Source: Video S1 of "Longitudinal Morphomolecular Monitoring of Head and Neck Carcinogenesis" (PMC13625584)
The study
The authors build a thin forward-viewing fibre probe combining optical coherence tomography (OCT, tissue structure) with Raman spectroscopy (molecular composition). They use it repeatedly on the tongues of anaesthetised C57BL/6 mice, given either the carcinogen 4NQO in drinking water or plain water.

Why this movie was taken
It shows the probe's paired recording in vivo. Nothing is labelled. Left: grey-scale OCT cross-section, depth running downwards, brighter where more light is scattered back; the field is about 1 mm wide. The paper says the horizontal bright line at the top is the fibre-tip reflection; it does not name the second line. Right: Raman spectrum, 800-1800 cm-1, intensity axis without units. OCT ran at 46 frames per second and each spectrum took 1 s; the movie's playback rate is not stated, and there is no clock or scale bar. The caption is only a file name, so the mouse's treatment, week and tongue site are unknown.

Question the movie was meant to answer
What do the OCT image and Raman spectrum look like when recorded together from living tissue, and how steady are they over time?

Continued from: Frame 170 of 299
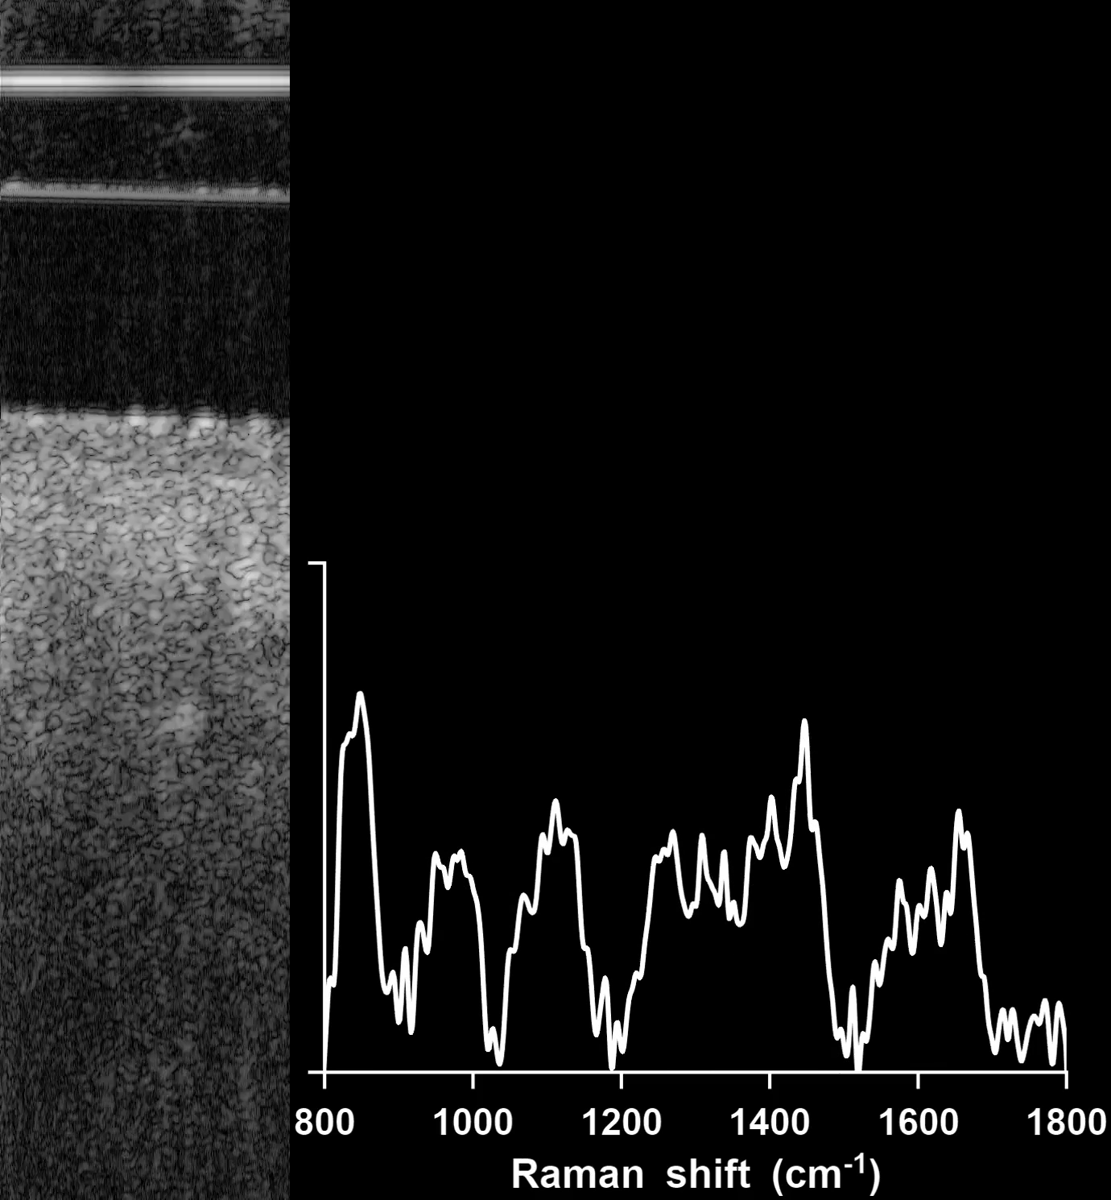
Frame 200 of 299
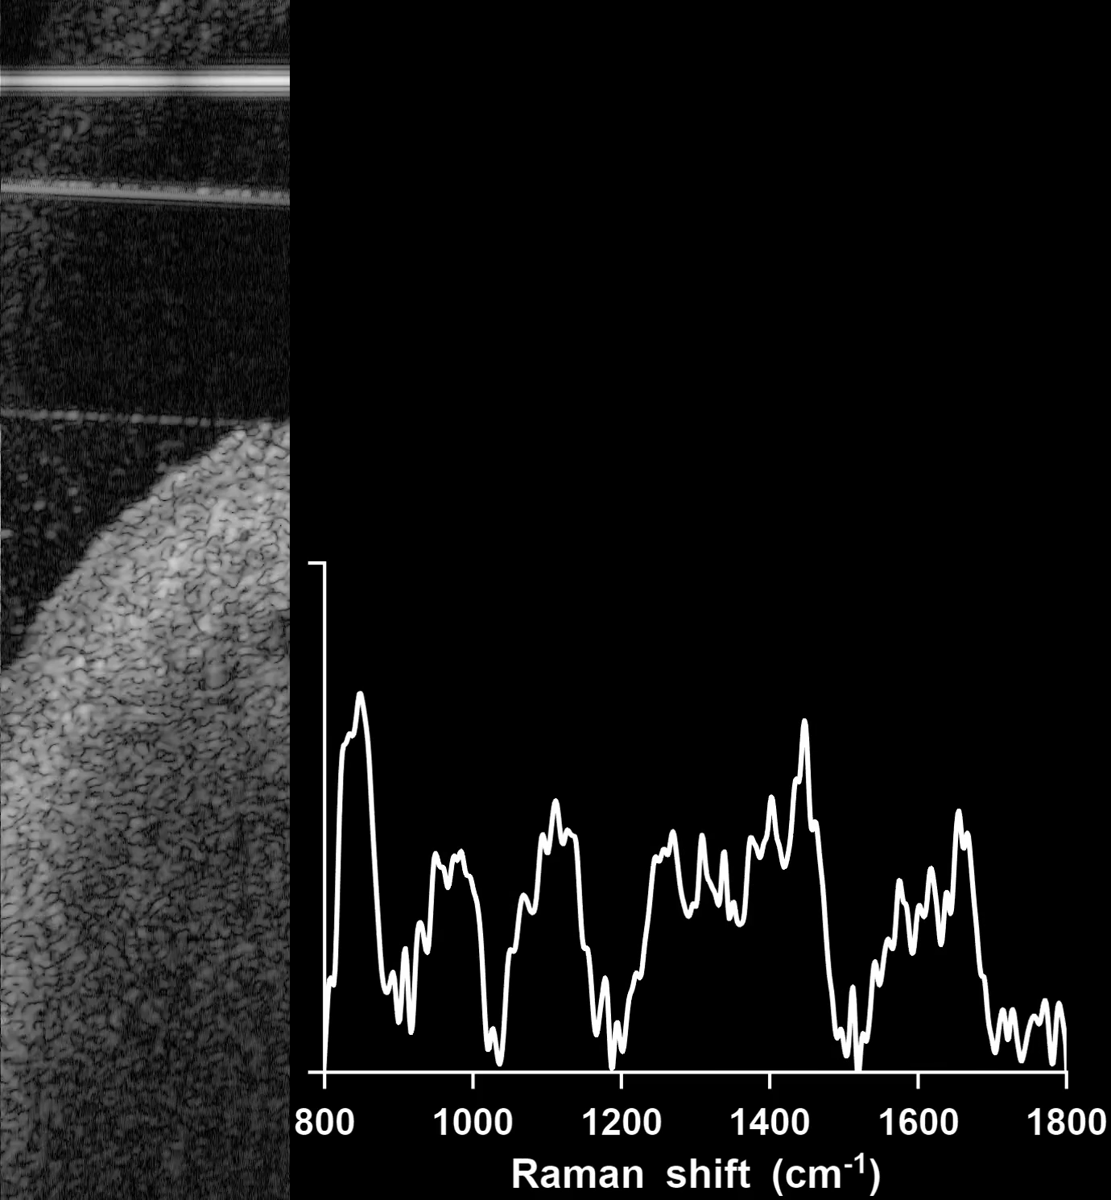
The tongue mucosa is partly peeling away from the probe, showing its natural rounded contour. Withdrawal begins about five frames after the last note, once the deep tissue has recoiled toward its earlier position. One side recedes, returns partway, then recedes further, so the tongue and probe are probably shifting haltingly, perhaps toward the tongue margin or a fold. Where the tissue withdraws, a thin beaded line stays at the former surface height and tilt, parallel to the line above. It is probably the probe's outer face, so contact was flattening the mucosa, and the beads may belong partly to that face or to saliva on it. The exposed gap contains sparse scatterers, perhaps saliva or gel with shed cells.

The strongly scattering upper tissue now bends with the surface, which argues against a fixed focus as its sole cause; collagen-rich lamina propria or attenuation still fits. A dark cleft near its base appears, vanishes, returns and ends at the edge, likely a vessel or fibre gap crossing the plane.

The fifth Raman reading is still held and predates this loss of contact.

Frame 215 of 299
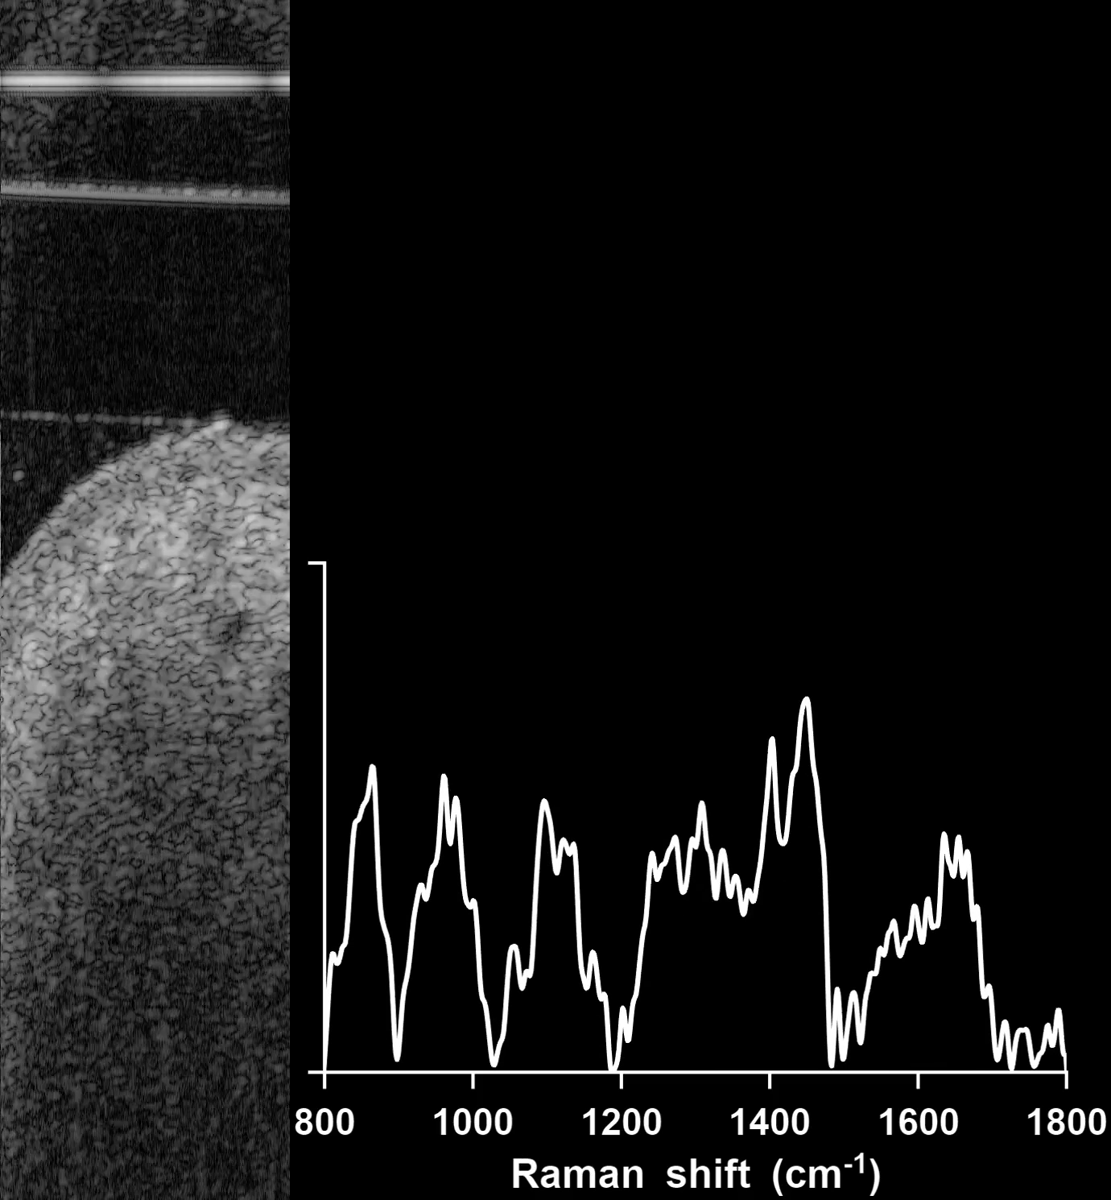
The tongue is rocking against the probe rather than steadily peeling away. Its rounded surface swings back toward contact, recedes sharply, then largely returns within about two frames, too fast for tissue remodelling; handling or a breathing jerk is likely. Small raised scatterers on the exposed slope could be shed keratinised cells or low papillae.

Beneath, the dark cleft lengthens inward as the dome shifts back, then almost disappears within a few frames. Slip through the imaging plane therefore matters too. A compact pocket now lies at similar depth, as an obliquely cut vessel or fibre gap might, but no flow shows inside it.

The sixth Raman reading, about 42 frames after the fifth, probably spans the loss of contact, yet proteins and lipids still give a strong CH₂/CH₃ band near 1450 cm⁻¹. All six traces enclose the same area within about 2%, so each appears normalised. Lost tissue signal could therefore not show as a lower trace, and a strong band proves only that tissue still shaped the spectrum. The 848 peak drops and shifts near 865, weakening a tyrosine or proline assignment; amide I/C=C splits into ripples, and phenylalanine remains unresolved.

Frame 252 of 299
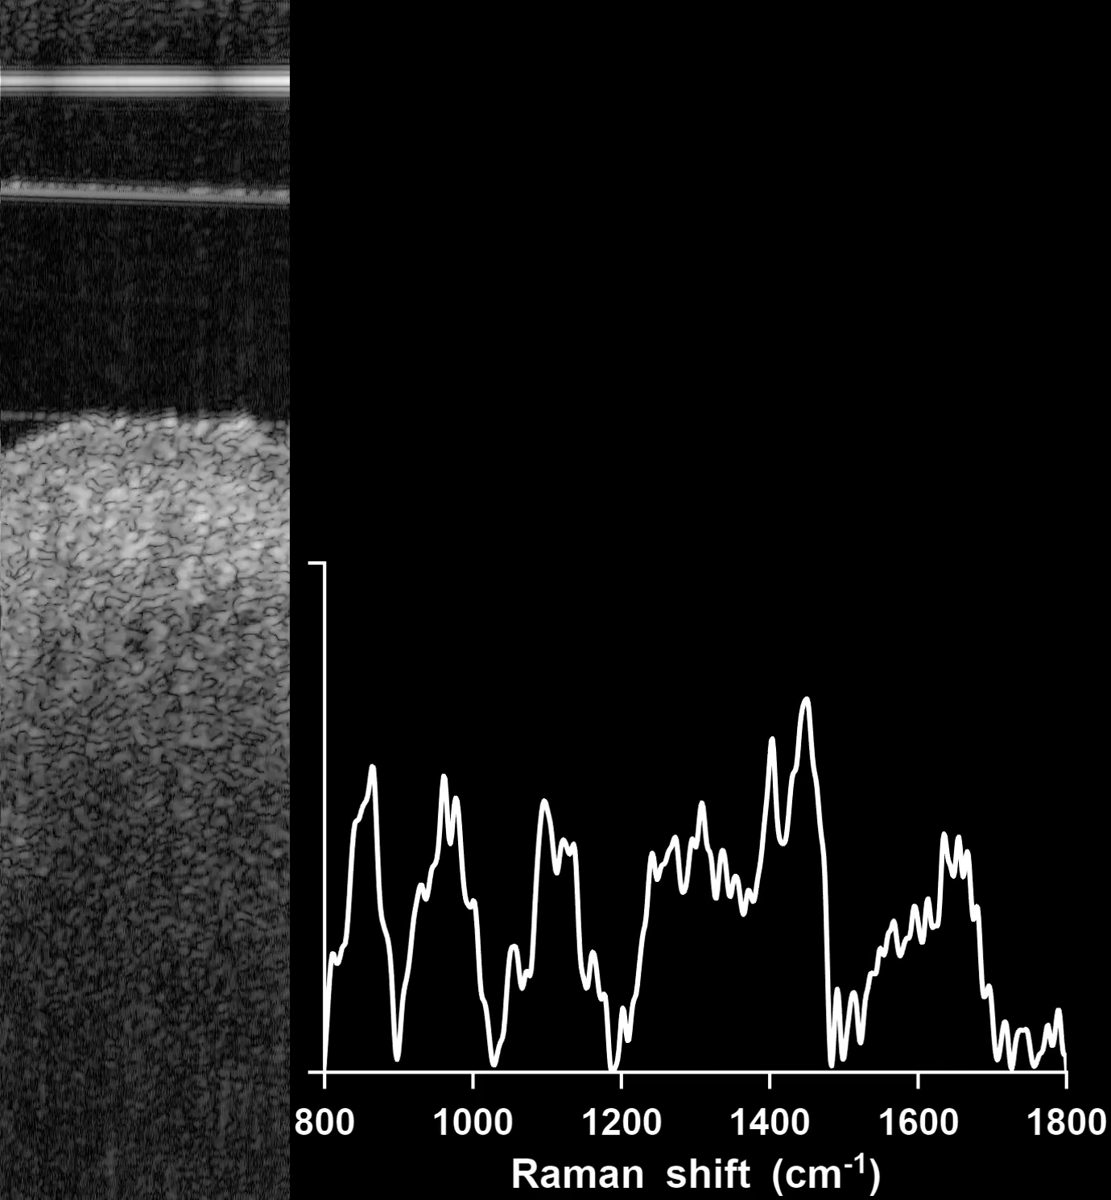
The tongue rocks twice more, then settles back against the probe, and renewed contact is flattening its mucosa. The withdrawn side drops away again within one frame, nearly as far as before, recovers and drops once more, then rises quickly over about a dozen frames. It closes more slowly and a little unevenly after that, leaving a small gap at the edge. This probably reflects the tongue shifting back or the operator restoring pressure, with soft tissue yielding as contact spreads. The surface rises to the thin beaded line and stops, supporting that line as the probe's outer face.

As the dome flattens, the strongly scattering upper layer again spans the width above dimmer tissue. The thin bright surface line and the dimmer band beneath it follow the curved surface even where it is clear of the probe, so they belong to the tissue, as keratin and epithelium would. The compact dark pocket persists briefly, then disperses by the time the surface has partly returned. Slip out of plane or compression of a vessel or tissue gap could explain that; no flow distinguishes them.

The sixth Raman reading is still held, so it cannot show whether restored contact changes the molecular signal.

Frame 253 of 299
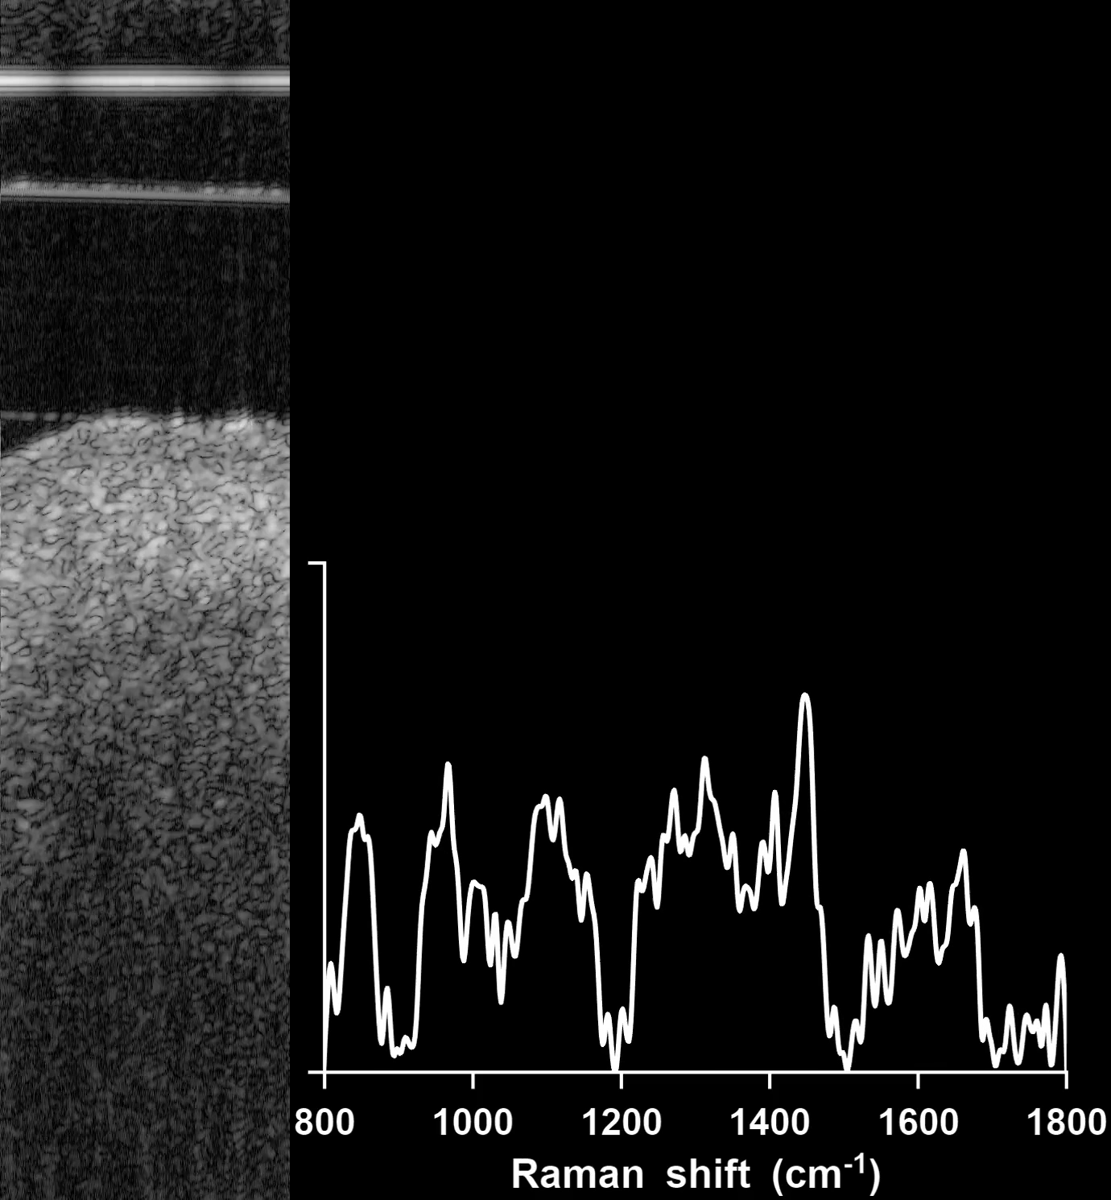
The mucosa has now been read chemically a seventh time, in a spectrum whose 1 s acquisition probably spans the tongue's return to the probe. Proteins and lipids keep their CH₂/CH₃ band near 1447 cm⁻¹ at nearly the same height but narrower, and amide I with lipid C=C gathers again into a peak near 1660. Because the traces appear normalised and contact was mixed, this shows a robust tissue signature, not unchanged composition or signal strength.

Peaks near 1271 and 1312 lie close to positions seen in several earlier readings, so amide III/lipid =CH and CH₂ twisting modes gain support; the third peak, now near 1350, is less consistent. A peak near 1405 recurs, lower, and could include protein carboxylate. Phenylalanine still shows only a broad shelf near 1000–1015, while the returning spike near 1790 shows how large noise remains.

The tissue stays pressed against the probe across most of its width; its edge gap opens only slightly, too little to explain the new spectrum.

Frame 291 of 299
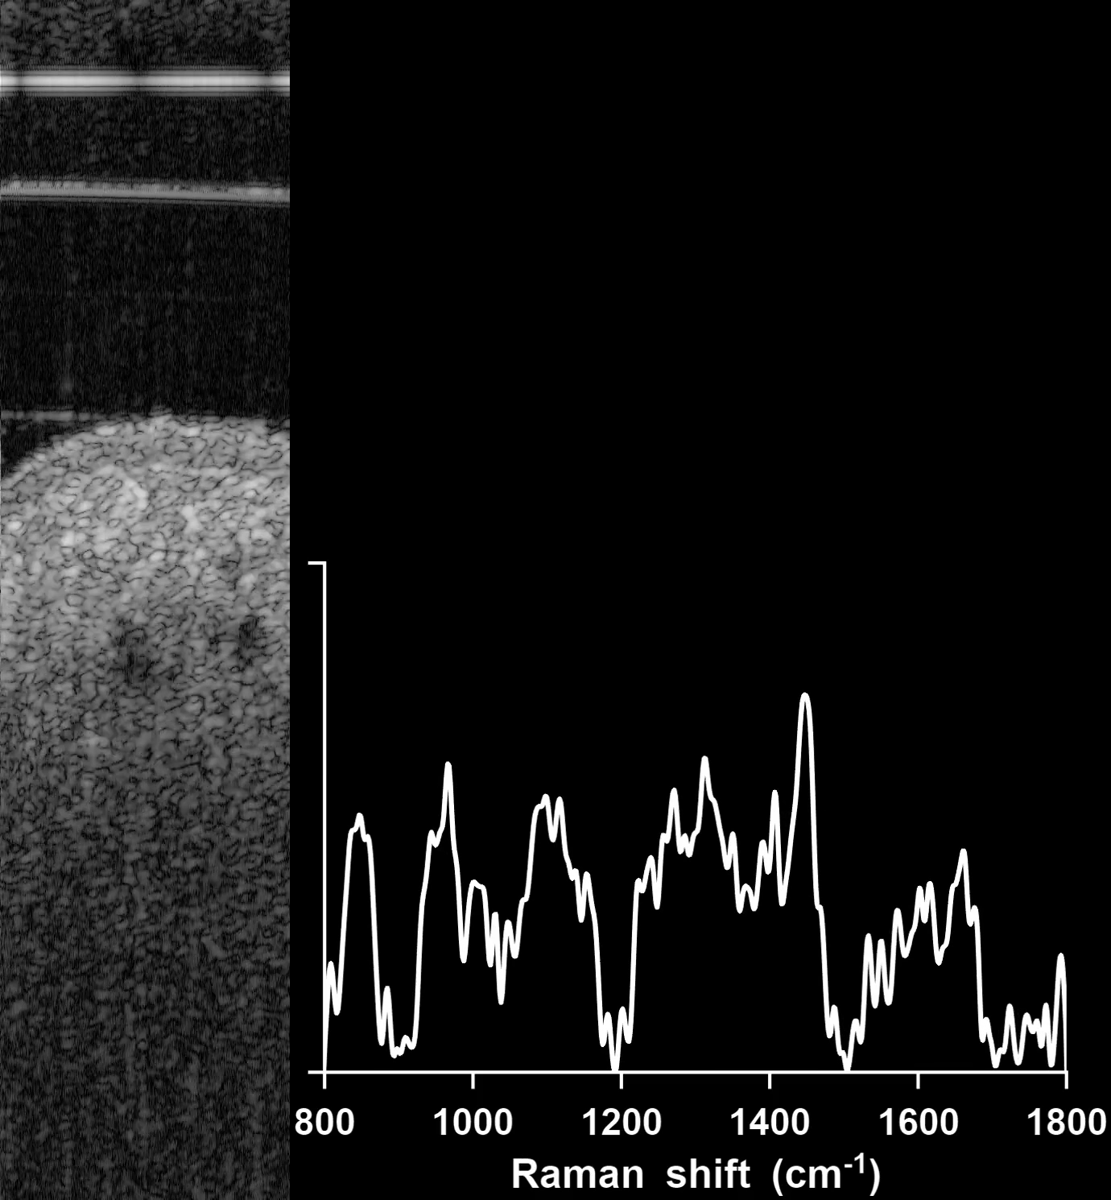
The tongue tips over the probe face and then peels away again on the same side, so its settling was only temporary. The former gap closes within about three frames, while the opposite edge sinks slightly from the probe, so pressure shifts across the mucosa rather than becoming even. Within about ten frames the first side lifts off again, withdraws unevenly and jumps wider in a single step, ending with a wider gap than before. The tongue is probably rolling, or pressure is easing.

Two weakly scattering pockets now persist just below the strongly scattering layer, one central and one entering at the opposite edge. The central one becomes distinct while contact is fullest, which makes compression a weaker explanation for the earlier pocket's loss. Late in the interval both move about 0.1 mm toward the receding side, in steps, at nearly constant depth and roughly 0.4 mm apart. That shared movement makes speckle unlikely. Paired vessels near the lamina propria–muscle boundary are a reasonable guess, but muscle clefts or ducts also fit, and neither pocket shows clear flow.

The seventh Raman reading is still held, adding no chemistry.

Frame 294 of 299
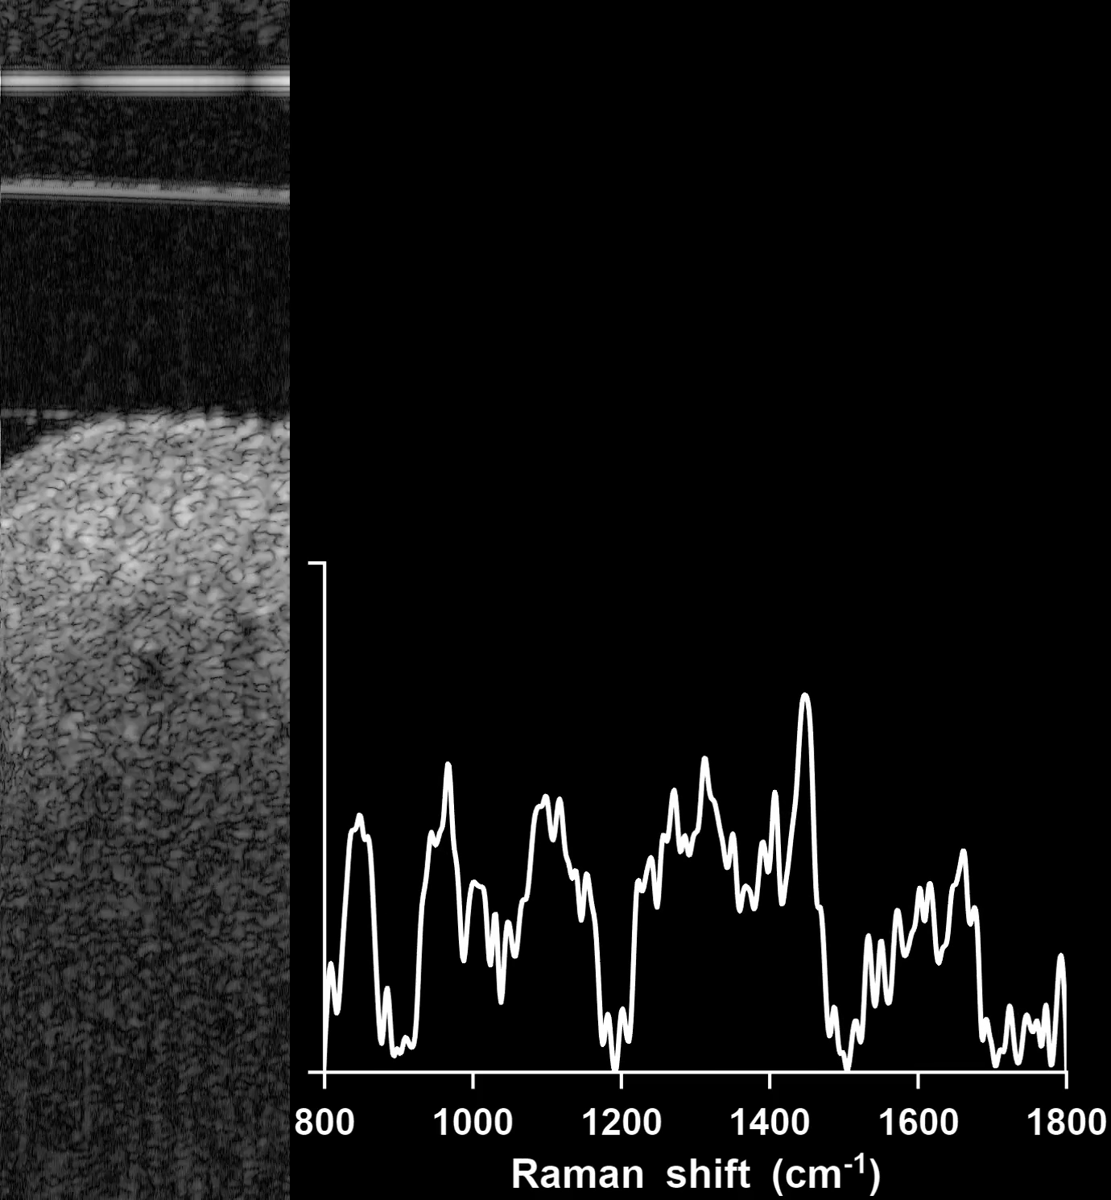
The mucosa is almost motionless for one frame, then lands in a different sampled plane. In the still step the surrounding tissue keeps its bright scatterers and much of its speckle while the central pocket's interior darkens and becomes more finely streaked. Moving red cells could do this, so it modestly strengthens the vessel reading, though one step cannot establish flow.

In the next frame speckle changes throughout and the rounded shoulder returns slightly toward the probe. The central pocket nearly vanishes, then is seen smaller, deeper and about 0.1 mm farther from the receding side; its neighbour fades almost in place. This uneven change weakens the shared movement I described and fits obliquely cut vessels or fibre gaps crossing a new plane.

The same pattern, one still step and then a jump, came 15 frames earlier, well away from any Raman update. A tongue that pauses and then jerks therefore fits better than a recording pause tied to the spectrometer, though two cases set no rhythm. The seventh Raman reading is still held.

